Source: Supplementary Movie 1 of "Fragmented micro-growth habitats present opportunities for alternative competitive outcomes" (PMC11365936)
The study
The authors enclose pairs of bacterial strains, a few founder cells each, in picoliter water-in-oil droplets, and compare how the pairs fare there with how they fare in well-mixed liquid culture. Several types of interaction between strains are tested.

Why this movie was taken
It belongs to the test of two Pseudomonas protegens strains sharing one carbon source, succinate (10 mM according to the movie legend). Strain CHA0 carries a constitutive green fluorescent protein (shown green); strain Pf-5 carries constitutive mScarlet-I (shown magenta). CHA0 can make tailocins, phage-tail-like particles to which Pf-5 is sensitive and CHA0 itself is resistant. The movie is a time-lapse of a single droplet, in one panel. Droplet time-lapses in the paper were taken with a 20x objective on an inverted epifluorescence microscope, in a chip with a 10 µm high chamber, every 10 min; whether that interval applies to this file is not stated. No clock or scale bar is visible in the frames seen.

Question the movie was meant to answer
What happens over time to the cells of each strain when both are enclosed in the same droplet?

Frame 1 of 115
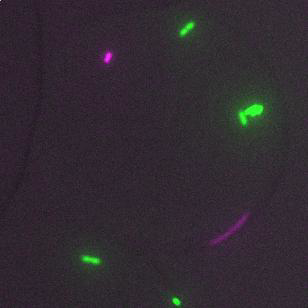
Two related *Pseudomonas protegens* strains are shut into one tiny volume, where they must draw on the same succinate and whatever one releases stays close to the other. Succinate feeds directly into the TCA cycle, so both should be able to grow and divide until it runs out. CHA0 has an additional weapon. In earlier work on this same pair, CHA0 tailocins were assembled inside single cells and freed when those cells rounded up and burst (PMC7815802); the particles recognise O-antigen sugars on Pf-5 (PMC9213528), drive a tube through its envelope and collapse its membrane potential. Without induction fewer than 1% of CHA0 cells produced them, yet one bursting cell killed about eighteen Pf-5 cells on average (PMC7815802). With so few founders the outcome may hinge on when a single CHA0 cell bursts.

At the start both strains are present and sparse. Inside the droplet CHA0 is one rod, with a mid-cell narrowing that suggests division is under way, and a small bright group of at least two touching cells. Two further CHA0 rods lie outside the droplet's faint rim, probably in a neighbouring droplet. Pf-5 is represented by one compact, bright mScarlet-I cell and one long, dim, curved streak. The streak is probably a motile cell smeared along its swimming path during the exposure, though a filamentous cell is possible. The retained mScarlet-I suggests intact Pf-5 cells, and I see no sign of lysis in either strain yet.

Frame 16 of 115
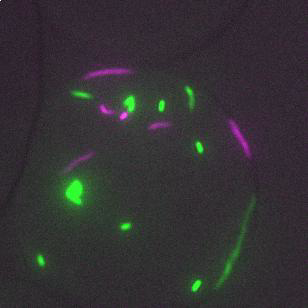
Both strains are growing on the shared succinate, and Pf-5 shows no sign yet of being killed. Pf-5 rises from two visible cells to about four, then about six, while CHA0 goes from a few rods and one small clump to around ten separate cells plus the clump. The counts are approximate, because the droplet drifts and cells leave view. If frames are 10 min apart, that is roughly one and a half doublings in 2.5 h, plausible for unhindered growth.

Cells are scattered anew in each frame, and CHA0 now also makes a long, dim, curved streak, so both strains are probably swimming. The earlier Pf-5 streak is therefore better read as motion than as a filament. Swimming and diffusion would expose Pf-5 to any tailocins released anywhere in the droplet.

A very bright CHA0 clump persists throughout, probably several cells stuck together. I see no definite lysis. Tailocin release may not have begun, or may still be too low to stop Pf-5.

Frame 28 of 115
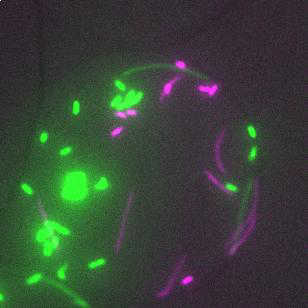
Both strains keep multiplying, so the shared succinate does not yet seem limiting and tailocins have not visibly checked Pf-5. Pf-5 rises from about six cells to a dozen or so. Individually visible CHA0 rises from about ten to roughly twenty-five, not counting the bright clump. That is about one doubling or slightly more for each strain.

Many Pf-5 cells still leave long streaks. Flagellar motors in pseudomonads run on the membrane ion gradient that a tailocin hit would collapse, so these swimmers are probably unharmed. Several streaks in both strains curve along the droplet edge, as expected for cells swimming along the oil interface.

CHA0 also grows as clusters. The bright clump nearly triples in area, about the pace that division alone could give, and stays put although the droplet shifts slightly around it, so it is probably stuck to the chamber surface. A pair of cells elsewhere becomes a group of about five, probably because daughters stay together. Pf-5 cells lying beside that group remain bright and rod-shaped. The widening GFP haze is more likely out-of-focus light from the clump than GFP spilled by lysis, which I cannot identify here.

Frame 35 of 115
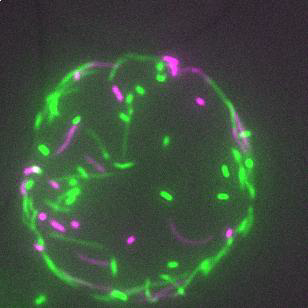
CHA0 abandons its clumped state and becomes mostly free-swimming, while Pf-5 still shows no clear damage. The CHA0 clumps first enlarge and recruit neighbours, then the last large one shrinks and breaks up within about two frames, leaving a few loosely grouped rods. Dispersal fits better than mass lysis: the droplet's total GFP does not fall as the clumps go, intact CHA0 rods are more numerous elsewhere, long swimming streaks now line much of the droplet edge, and the GFP haze around the clumps fades with them, supporting out-of-focus light as its source.

In other pseudomonads, starvation lowers cyclic-di-GMP and frees a surface adhesin (PMC5741744), and suspended *P. aeruginosa* aggregates disperse when starved (PMC2677461); that is a possible trigger here. General exhaustion is unlikely, because Pf-5's total mScarlet-I is still climbing, but the inside of a dense clump could run short first. Cells may follow the edge because swimmers are trapped hydrodynamically at interfaces, or because oxygen enters through the oil.

Pf-5 reaches roughly twenty cells or a few more, many still swimming, so it has continued to grow. A few look round, but rods seen end-on would too. Any tailocins released so far have not visibly stopped it.

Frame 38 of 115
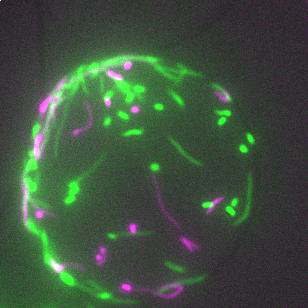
Both strains remain alive and motile, and the main change is where they gather. Cells are spread around most of the droplet edge at first, then crowd briefly at one spot on it. By the current frame, CHA0 and Pf-5 are packed together along one side, leaving the opposite edge nearly empty. A shared taxis, perhaps toward oxygen entering through the oil, could do this, but the crowded site shifts between frames, so chance trapping of swimmers at the interface is also possible.

Not every CHA0 cell swims: a small group remains exactly where the large early clump sat, and several rods nearby barely move for a frame or two, so dispersal is incomplete and some cells are probably attached there.

Pf-5 still draws long, looping tracks, which requires working flagellar motors and argues against widespread tailocin damage. Compact, round-looking Pf-5 cells persist but do not clearly increase. Crowding and overlap prevent a reliable count, but Pf-5's total mScarlet-I is clearly higher than before this interval, so it is still growing. CHA0's total GFP changes little. I see no definite lysis.

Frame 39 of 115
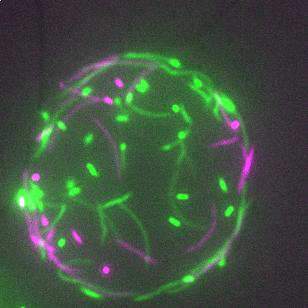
The crowding of both strains along one side does not last. CHA0 and Pf-5 are again spread around nearly the whole droplet edge, including the stretch that was almost empty one frame ago. This weakens the idea of shared taxis toward a fixed oxygen source. Pseudomonads typically swim at tens of micrometres per second, enough to cross a droplet this size in seconds, so at 10 min per frame each image would catch a largely new arrangement.

A dense CHA0 knot now sits at the edge, overlapping at least one Pf-5 cell and with more Pf-5 alongside. It may be a chance pile-up of swimmers or cells sticking together again; only its persistence would tell. A small CHA0 group in the interior stays almost in place, so some cells remain non-swimming.

Pf-5 still leaves long tracks, so many of its cells remain energised. Its compact, round-looking cells are no more numerous than before, and I see no definite lysis in either strain.

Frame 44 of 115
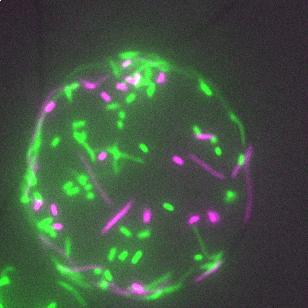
More Pf-5 cells are now caught as short, sharp rods, about seventeen against seven or eight before, so a larger share are slow or pausing. Some of the rise is new cells: Pf-5's total mScarlet-I climbs by about a quarter over these five frames, to a population of at least twenty to twenty-five. CHA0 also shows many sharp rods in the interior, so the slowing is probably shared, perhaps from falling oxygen or succinate, and doesn't by itself point to tailocins. The rods stay bright, and several Pf-5 cells still draw long tracks, so their motors remain powered.

The dense CHA0 knot at the edge loosens within a frame or two, which favours a passing pile-up over lasting adhesion. A mixed crowd of both strains gathers elsewhere on the edge. The stationary interior CHA0 group goes from about three cells to six within one frame, too fast for division alone, so it probably gains arrivals.

One enlarged, round Pf-5 cell appears briefly; it could be swollen or merely out of focus. No spilled mScarlet-I fills the droplet after it, and I see no definite lysis.

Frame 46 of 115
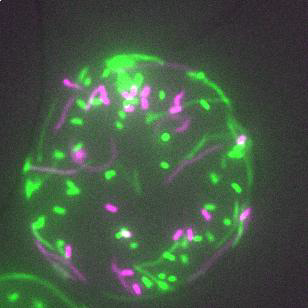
Both strains stay alive and mobile, and CHA0 sticks together only loosely. The interior CHA0 group thickens into a bright clump with Pf-5 alongside, then falls back to about three cells one frame later. At the droplet edge, the mixed crowd thins and is then replaced by a dense CHA0 knot with several Pf-5 cells at its inner margin. Division cannot build or remove groups that fast, so cells must be joining and leaving. Weak, reversible adhesion would explain this, as would swimmers briefly piling up at the oil interface.

Pf-5 remains at roughly twenty to twenty-five cells, with no clear net gain or loss. Several of its rods touch in end-to-end or V-shaped pairs, possibly recently divided sisters, and others draw long or looping tracks, so their motors still run. Even Pf-5 cells touching the CHA0 knot stay bright. One Pf-5 cell looks large, round and blurred; it could be swelling, but an out-of-focus or spinning cell would look similar. Neither strain shows definite lysis.

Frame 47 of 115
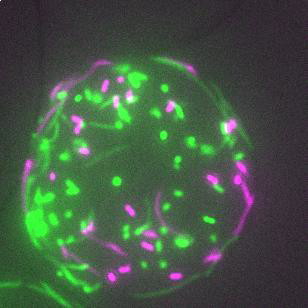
CHA0 dismantles one dense knot and builds another within a single frame, so these gatherings turn over by cells arriving and leaving, not by growth. The knot at one edge shrinks to a few loose cells, while a new one forms farther round the edge, where only small CHA0 groups sat before. That favours passing pile-ups of swimmers at the oil interface, although the small groups could have acted as sticky seeds. A three-cell CHA0 group nearby keeps its place and shape, so a few cells are probably attached to the chamber or to each other.

Pf-5 shows no clear net loss and still swims, with tracks along the edge and in the interior. Where the blurred, round Pf-5 cell lay, a compact, bright Pf-5 rod now lies beside CHA0; if it is the same cell, focus or spinning explains the blur better than swelling. One CHA0 cell now looks similarly enlarged and hazy. It could be out of focus or beginning to lyse, and this frame alone cannot decide.

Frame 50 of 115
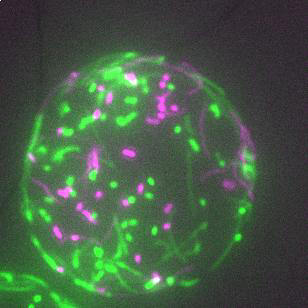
Pf-5 is still holding its ground and has probably grown slightly: I count roughly thirty cells now against about twenty-five to twenty-eight before, though overlapping tracks leave several uncertain. Many are short, bright rods or dots. Smaller daughters as succinate runs down could explain this, as could rods seen end-on. Other Pf-5 cells still draw looping tracks, so any tailocins present have not disabled the population.

Grouping now involves Pf-5 too. About seven Pf-5 cells form a loose row in the upper interior within one frame, too quickly for division, so they either stick briefly or met by chance. The three-cell CHA0 group's site gains Pf-5 neighbours and becomes a mixed cluster, again without visible damage.

The dense CHA0 edge knot disperses in one frame. A large CHA0 clump with a curved, arc-like margin then appears nearby and is gone one frame later, most likely a moving aggregate rather than a lysing cell. The hazy CHA0 cell cannot be traced, so its fate stays open.

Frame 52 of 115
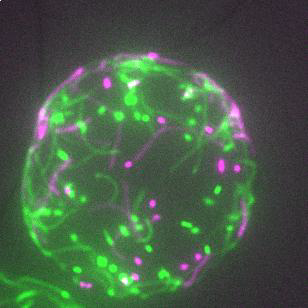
Pf-5 is swimming again more than before, so its earlier abundance of sharp, slow cells was not a lasting shutdown. The row of about seven Pf-5 cells is gone one frame later, which favours a loose, brief association. By the current frame fewer sharp Pf-5 cells remain in the interior, while long tracks cross it and bright Pf-5 patches line both sides of the edge. The total is probably still about thirty or slightly more, so this looks like redistribution rather than loss. It also weakens my idea that falling oxygen or succinate was steadily slowing both strains.

In contrast, a mixed CHA0–Pf-5 contact near the upper edge keeps almost the same place throughout. A CHA0 cluster has occupied this area since early in the movie, so some cells there are probably attached to the chamber surface.

Just beneath it, where CHA0 cells sat one frame earlier, one CHA0 body is now round and about twice a rod's width. CHA0 cells that release tailocins do round up before they burst (PMC7815802), but end-on or overlapping cells at this crowded site could look similar. It keeps its GFP, so it has not burst, and tailocin release remains unproven.

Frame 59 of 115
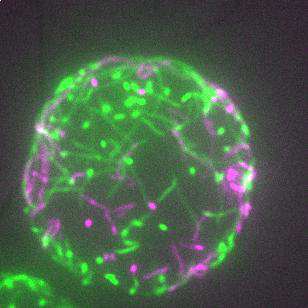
Pf-5 shifts further toward swimming and is still slowly gaining, with no sign yet that CHA0 is killing it. Sharp, slow Pf-5 cells in the interior stay at about a dozen at first, then fall to roughly half that, while Pf-5 tracks multiply in the interior and along the edge, with nearly twice as many caught per frame as before. Individual cells are too blurred to count, but total mScarlet-I rises by about a tenth, so nothing is being lost. Motors powering that many tracks imply that most Pf-5 membranes are still energised.

Growth has nevertheless slowed sharply in both strains compared with the early part of the movie, probably because succinate or oxygen is running down.

Some Pf-5 tracks now close into small rings or narrow loops near the edge. Cytoplasmic mScarlet-I should fill a swollen cell, so hollow rings more likely trace cells circling close to a surface. A Pf-5 crowd on the upper edge disperses, and another now gathers with CHA0 on one side, so pile-ups remain brief.

The rounded CHA0 body cannot be followed; ordinary CHA0 rods now occupy that area. Overlapping cells therefore seem likelier than pre-lysis swelling, though an unseen burst between frames remains possible.

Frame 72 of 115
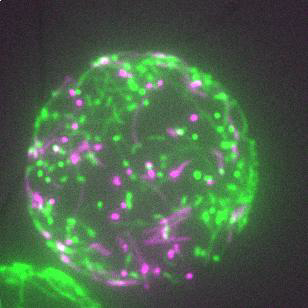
Pf-5 persists and becomes mostly compact, with no sign of collapse, while growth nears its end. Few sharp Pf-5 cells are visible early in the interval, but many more appear from about midway, and I count fifty or more now. Much of this rise is swimmers slowing into view, because total mScarlet-I gains only about a tenth.

The cells are also getting shorter. Distinct CHA0 cells lose roughly 15% of their apparent length over the interval and Pf-5 follows less strongly, while total GFP rises by only a few percent. More, shorter cells with little new biomass fits division without full regrowth, as other bacteria do on entering starvation, though rods seen end-on would also look short.

Tailocin damage fits poorly. In another droplet of this pair from the same study, where Pf-5 does lyse, Pf-5 alone stops swimming, swells and empties its mScarlet-I into the droplet within about ten frames, while CHA0 swims on. Here CHA0 compacts alongside Pf-5, and no such pool of free mScarlet-I forms. The slowdown is incomplete: CHA0 still makes many tracks shortly before the current frame, and some Pf-5 cells still smear or streak. Mixed edge crowds keep shifting, and I see no definite lysis in either strain.

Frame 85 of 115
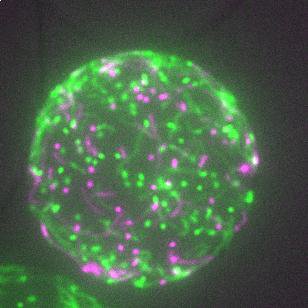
Pf-5 keeps its place beside CHA0, but both strains have now all but stopped adding biomass. Distinct Pf-5 cells still rise by about a fifth, to nearly seventy, yet total mScarlet-I stays flat, and so does total GFP. The extra cells are therefore mostly swimmers settling into view and short daughters of a last division, as expected once succinate or oxygen limits growth.

The compact, slow-looking state has lasted in both strains, and such cells now fill more of the interior. Because resistant CHA0 shares it, starvation still explains it better than tailocins, though upright rods would also look like dots. Motility persists: Pf-5 leaves some short, curved tracks, and CHA0 still streaks along the edge.

A wide, round CHA0 body stays at one interior site for about half the interval, then can no longer be followed. In *P. aeruginosa*, most cells that round up explode within a minute, though a few last tens of minutes or longer (PMC4834629). Such persistence therefore favours a settled, upright or overlapping cell without proving it. I see no definite lysis.

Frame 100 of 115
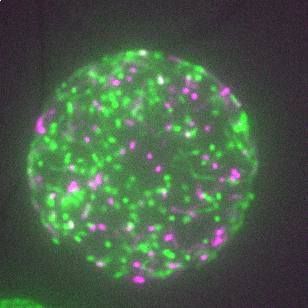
Both strains have settled into a plateau, with Pf-5 persisting at roughly sixty-five to seventy distinct cells and no sustained gain or loss. Corpses that kept their mScarlet-I would also be counted, but in another droplet of this pair from the same study, lysing Pf-5 cells lost it to the surrounding liquid within a few frames. No such pool appears here. Pf-5 tracks have become scarcer, yet some cells still leave short ones, so at least those are energised.

The clearer change is in CHA0: its bright, streaked band at the droplet edge thins modestly, while compact CHA0 cells fill the interior. Fewer cells swimming along the interface could produce this without much division, so I would not read it as CHA0 outgrowing Pf-5. Slowing in both strains still fits nutrient or oxygen limitation.

CHA0 crowds in the upper interior, shifts shape for several frames, then loosens. A tight CHA0 clump now lies near one side with bright Pf-5 cells against it. Both places are where CHA0 clumped early in the movie, so a few attached cells may seed each gathering. Such contact brings no visible Pf-5 loss, and I see no definite lysis, so effective tailocin killing remains unsupported here.

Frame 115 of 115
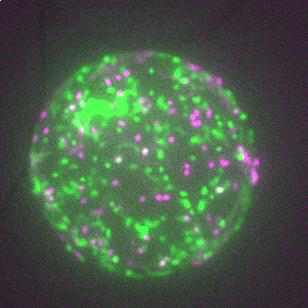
Pf-5 ends the movie alive beside CHA0. Some sixty-five to ninety Pf-5 cells remain, depending on how strictly dim ones are counted, with no sustained loss, and a few short smears suggest some still swim. From roughly two founders, that is a little over five doublings. CHA0 went from a few cells to at least 150, also about five, so their ratio has shifted little. Shared succinate used until growth stalled explains this best. Total mScarlet-I has slipped by about a tenth from its peak without any pool of free mScarlet-I; bleaching or slow protein loss would do that. Tailocins may have been released unseen, but any release here was too little or too late to clear Pf-5.

CHA0, still compact and mostly slow, gathers again. Loose groups in the upper interior shift and re-form, then over the last three frames a dense clump assembles, the largest since the early dispersal, and it holds its place in the final two. That is too fast for division, so cells must be converging, perhaps by renewed adhesion; whether it would last is unknown. Pf-5 sits mainly around its margin, though bright GFP could hide some inside. Those neighbours stay bright, and I see no definite lysis.

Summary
CHA0 and Pf-5 share a finite pool of succinate in one droplet, and CHA0 could in principle lyse and release tailocins that depolarise Pf-5. Times assume 10 min per frame, which is not confirmed for this file. Frame 1 shows two Pf-5 cells and about three CHA0 cells, one small clump among them; two more CHA0 rods lie outside the droplet. Both strains multiply through frame 28 (4.5 h), with signals doubling about every 8-10 frames. CHA0 also forms clumps, which break up by frame 35 (about 5.7 h) as swimmers line the oil interface. Mixed crowds then form and dissolve there within a frame or two, too fast for growth. Pf-5's signal roughly doubles again between frames 33 and 50, then growth slows in both strains. Pf-5 pauses around frames 44-50 and swims widely again by frame 59 (9.7 h). Total fluorescence of both strains levels off near frame 70 (11.5 h), and both become compact and slow, probably from succinate or oxygen limitation. Distinct Pf-5 cells creep up to roughly sixty-five to ninety by about frame 85 (14 h) and stay there. CHA0 reaches at least 150 and gathers into a large clump at the end (19 h).

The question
In this droplet both strains grow and then stall together, and Pf-5 persists. The movie answers clearly for the fate of the populations, but only partly for the interaction. Frames 1, 28, 72 and 115 show the growth. Frame 59 shows Pf-5 swimming widely beside CHA0, so many of its cells were energised then. The companion movie, another droplet of the same pair, shows the alternative: midway through it Pf-5 stops swimming while CHA0 swims on, some Pf-5 cells swell, and nearly all empty their mScarlet-I into the droplet within about ten frames, which the authors assume is due to tailocins. Nothing like that happens here, so mass killing is excluded, though loss of one or two Pf-5 cells or a single CHA0 burst between frames would escape notice. Fewer than 1% of uninduced CHA0 cells make tailocins (PMC7815802), so chance could decide which droplets see a burst. Tailocins are unlabelled, so whether they were absent, late or ineffective cannot be decided, and two droplets cannot show how often Pf-5 survives.

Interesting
1. CHA0 clumps, disperses by frame 35 and clumps again by frame 115. A few cells stay at the two early clump sites for much of the movie, and later gatherings recur there (frame 100), so attached cells may seed them. Nutrient-linked control of adhesins through cyclic-di-GMP, as in *P. putida* (PMC5741744), could explain the dispersal. I am confident of the changes, but not of the cause. A cyclic-di-GMP reporter and adhesin mutants would test it.

2. Both strains gather at the oil interface, at shifting sites (frames 38, 47 and 59). Hydrodynamic trapping is my favoured explanation, with oxygen-seeking possible. The gathering is clear, but its cause is not. Imaging many frames per second, with chemotaxis mutants and altered oxygen in the oil, would separate them. This matters because crowding changes how close Pf-5 comes to any lysing CHA0.

3. From about frame 70 both strains turn compact and slow. Cell numbers edge up while total fluorescence is flat, and cells look roughly a fifth shorter than before frame 50, so dividing without full regrowth during starvation fits, and resistant CHA0 shares the change. My confidence is moderate, because upright rods also look like dots. Measuring cell length in three dimensions, adding a membrane-potential dye, and comparing a tailocin-deficient CHA0 would separate starvation from tailocin damage.

